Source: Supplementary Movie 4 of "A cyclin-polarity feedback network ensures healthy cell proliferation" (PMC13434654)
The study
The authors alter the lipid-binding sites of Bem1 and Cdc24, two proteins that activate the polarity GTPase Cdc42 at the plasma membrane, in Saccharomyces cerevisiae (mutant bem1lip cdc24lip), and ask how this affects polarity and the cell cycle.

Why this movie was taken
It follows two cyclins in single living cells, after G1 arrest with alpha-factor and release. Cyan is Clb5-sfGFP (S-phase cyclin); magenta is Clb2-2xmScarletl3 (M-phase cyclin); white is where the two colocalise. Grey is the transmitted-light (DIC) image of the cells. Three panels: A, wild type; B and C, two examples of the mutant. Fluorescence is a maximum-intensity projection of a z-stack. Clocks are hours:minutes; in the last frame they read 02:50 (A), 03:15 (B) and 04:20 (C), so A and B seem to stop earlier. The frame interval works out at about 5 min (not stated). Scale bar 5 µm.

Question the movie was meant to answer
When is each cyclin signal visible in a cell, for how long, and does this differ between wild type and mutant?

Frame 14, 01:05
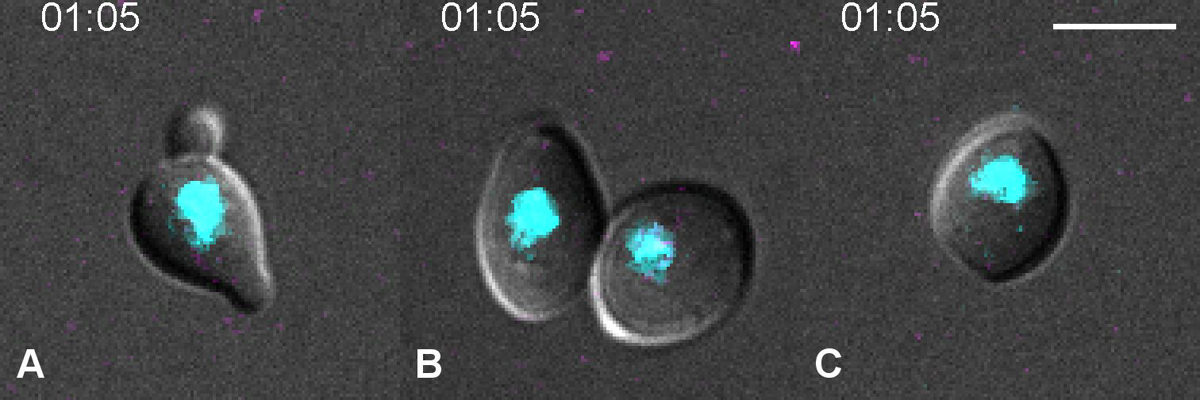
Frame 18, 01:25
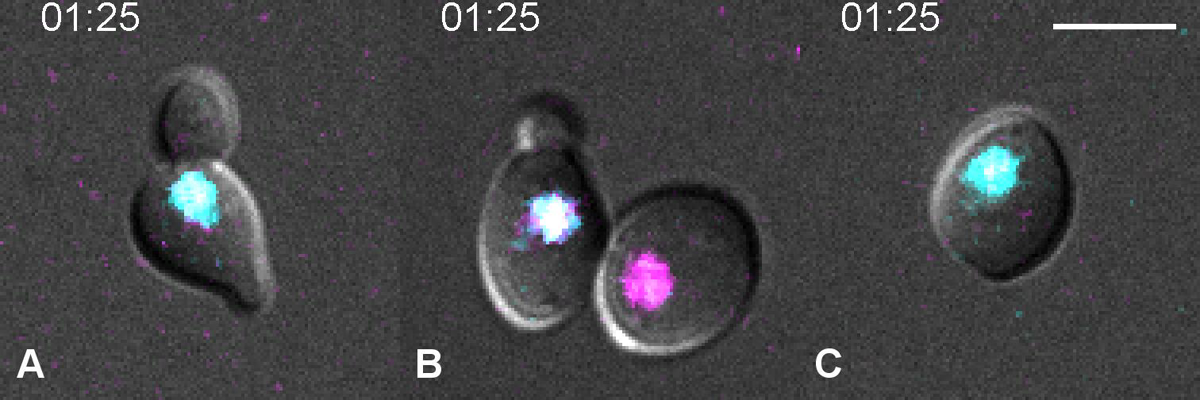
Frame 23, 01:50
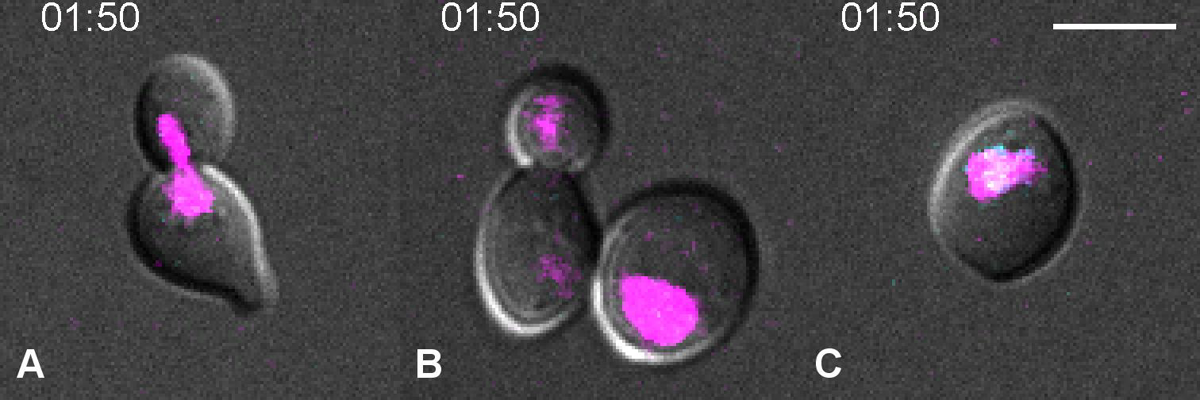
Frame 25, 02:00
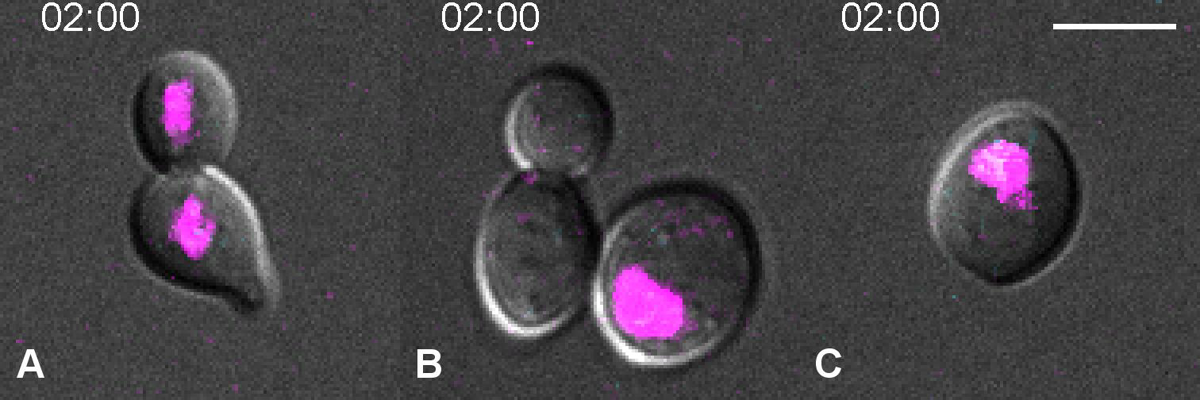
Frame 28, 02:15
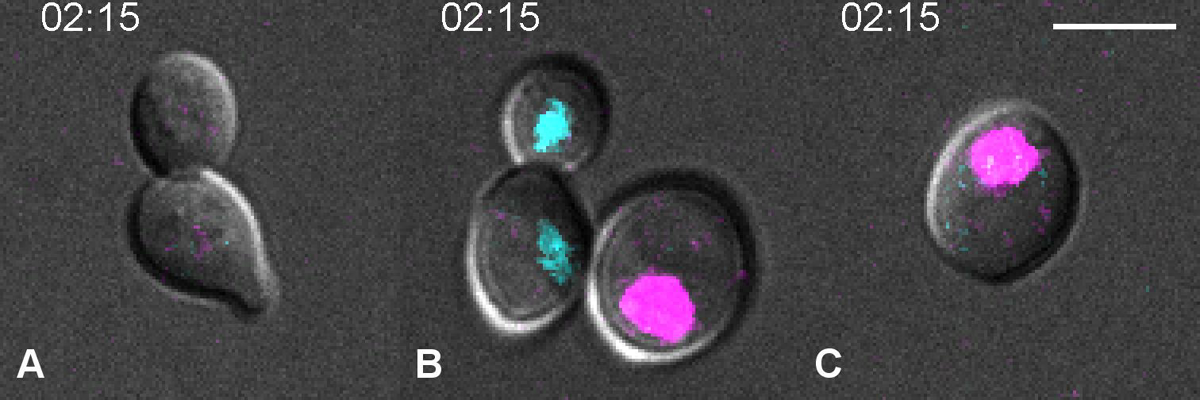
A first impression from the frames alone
Clb5 disappears about 15-25 min after Clb2 appears in every cell, whether or not anaphase follows. Frames: in wild type Clb2 is clear by about 01:25 and Clb5 is gone by 01:50. In the budded mutant the times are 01:20 and 01:35. In rounder B Clb2 shows traces from 01:00, is clear by 01:10-01:15, and Clb5 is nearly gone by 01:25-01:35. In C Clb2 is clear by about 01:30-01:35 and Clb5 is down to traces by 01:55-02:00. The unbudded cells then spend over an hour Clb2-high and Clb5-low with one nucleus. Knowledge: APC/C-Cdc20 destroys Clb5 just before anaphase, while Clb2-Cdk1 helps switch off G1/S transcription. Inference: Clb5 loss may follow Clb2 onset through transcriptional shut-off and turnover. If so, the Clb2-Cdk1 in these delayed cells is active enough for this job although anaphase is blocked. The alternative is early APC/C-Cdc20 activity with chromosome separation held back elsewhere. Either would refine a simple 'Swe1 keeps Clb2-Cdk1 off' reading.

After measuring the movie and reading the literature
Unbudded yeast lose S-phase cyclin long before anaphase
In 2 of 2 unbudded polarity-mutant cells the S-phase cyclin Clb5 was half gone more than an hour before the nucleus divided, against about 10 minutes in 2 of 2 dividing cells; the delay between Clb2 appearing and Clb5 going was not the same in every cell.

The mechanism could not be tested here: no movie combines Clb5 with securin, a CLB5 reporter or a Swe1 mutation. The claim of a common interval came out against the first reader.

Budding yeast normally makes the S-phase cyclin Clb5, then the mitotic cyclin Clb2, and destroys Clb5 shortly before the chromosomes part. The first reader proposed that Clb5 vanishes 15-25 minutes after Clb2 appears in every cell, even when anaphase is delayed.

The order is right in 4 of 4 nuclei, and in 2 of 2 unbudded mutant cells Clb2 stays high in one nucleus long after Clb5 has dropped. Bleaching is not the cause, because Clb5 becomes bright again in neighbouring daughters.

The common interval is not right. At half-maximum it is 14, 9, 2 and 17 minutes; at a low threshold it reaches 54. The paper's counts agree: overlap is about 15 minutes in wild type (n = 38), 18 in budded mutants (n = 19) and 49 in unbudded mutants (n = 27) (Supplementary Fig. 2e). The lengthening in unbudded cells is therefore already published.

A different contrast remains. Clb5 is half gone about 10 minutes before anaphase in 2 of 2 dividing cells, but 94 and 77 minutes before it in 2 of 2 unbudded cells. At the strictest threshold the gap in C shrinks to 33-50 minutes. The gap is drawn in Fig. 1h, but I found no statement or measurement of it. The speed of loss differs only modestly: 80 to 20% takes 15 and 17 minutes against 11 and 8. Only C shows a clear tail above the floor. The data are saturated and taken every 5 minutes.

End of synthesis plus turnover is my preferred cause (about 45%), but CLN2 mRNA staying high in the mutant and the near-normal first phase in C count against it. Partial APC/C-Cdc20 activity is a serious rival (about 35%), because Clb5 is an especially good early substrate (PMC4647693). Neither reading shows that Clb2-Cdk1 is active, since CLB5 transcription can be switched off independently of Clb2 (established knowledge). So the observation does not refine the paper's Swe1 model as claimed. I first read the early Clb5 decline in rounder B as independence from Clb2, but wild-type total signal also falls early, so I dropped that.

Clb5 appears in no other movie; Movie 6 repeats only the long Clb2-high delay. The nearest outside paper, PMC4647693, times Clb5 loss in dividing cells; what is left as new is the gap in two delayed cells. A modest extension of known biology.

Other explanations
1) Partial or early APC/C-Cdc20 activity removes Clb5 but not securin or Clb2 (about 35%). For: Clb5 is an especially good early substrate, with an ABBA motif and Cdk1-Cks1 bridging to phosphorylated APC/C, degraded about 6 min before securin (PMC4647693); the fast phase in C is near wild type. Against: it must act for 77-94 min without anaphase or visible Clb2 loss (though Clb2 display is saturated); M-CDK activates APC/C-Cdc20, and Y19 phosphorylation is high in population blots. Untested: no securin marker. 
2) Clb2 onset alone sets the clock for Clb5 loss (about 10%). For: same order in 4 of 4 nuclei. Against: 2-17 min at half-maximum, up to 54 min at a low threshold; the paper's unbudded overlap is about 49 +/- 20 min against about 15 in wild type. The early decline in rounder B is weak evidence against it: Clb2 is already slightly raised (10-14 units) at 01:00-01:05, and nuclear total Clb5 in wild-type A also starts to fall (472 to 342, 01:10-01:25) while Clb2 is low. 
3) Display artefact: thresholding, saturation, focus or dilution (about 10%, mainly for the kinetics). For: clipped peaks; nuclear area grows about 1.5-fold in C as Clb5 falls. Against: total signal falls too; neighbours become bright again; the paper's separate-channel kymograph shows the same loss.

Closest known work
PMC13434654 (source; opened): same cells; reports overlap and durations, not Clb5 loss relative to anaphase or its kinetics. 
Nearest outside paper: PMC4647693 (Lu et al. 2015; opened): single-cell Clb5-GFP loss timed to spindle-pole events; Clb5 destroyed about 6 min before securin. Same: loss just before anaphase in dividing cells. Different: no Swe1-delayed or unbudded cells in the passages read. Left as new: the 77-94 min gap, in 2 cells. 
PMC4558037 (Palou et al. 2015; opened): Swe1 and Rad53 lower M-CDK and block segregation under replication stress. Different: genotoxic stress; no Clb5 passage returned. It cites Lianga et al. 2013, 'A Wee1 checkpoint inhibits anaphase onset', which I could not open and which could contain a similar Clb5 result. 
PMC7876276 (Haspin and polarity failure; opened): search for Clb5, Clb2 and Pds1 returned nothing. 
PMC6712056 (abstract only): human cyclin A2 destroyed while the spindle checkpoint protects cyclin B1; an analogous uncoupling. 
PMC13726689 (abstract only): securin accumulates in long DNA-damage arrests in yeast; different trigger.

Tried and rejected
A constant Clb2-to-Clb5 interval: rejected by threshold sweep and Supplementary Fig. 2e. Bleaching: rejected, Clb5 recovers in the same panel. Hidden high Clb5 under magenta: rejected, green alone falls to floor. Dilution alone: rejected, total also falls, though saturation limits this. Clb2-Cdk1 active enough to shut off transcription: not supported; CLN2 mRNA persists. Early Clb5 decline in rounder B as proof of Clb2-independence: dropped, since Clb2 is already slightly raised and wild-type total shows a similar early decline. A second Clb5 drop at anaphase in unbudded cells: not measurable, Clb5 is already at the floor.

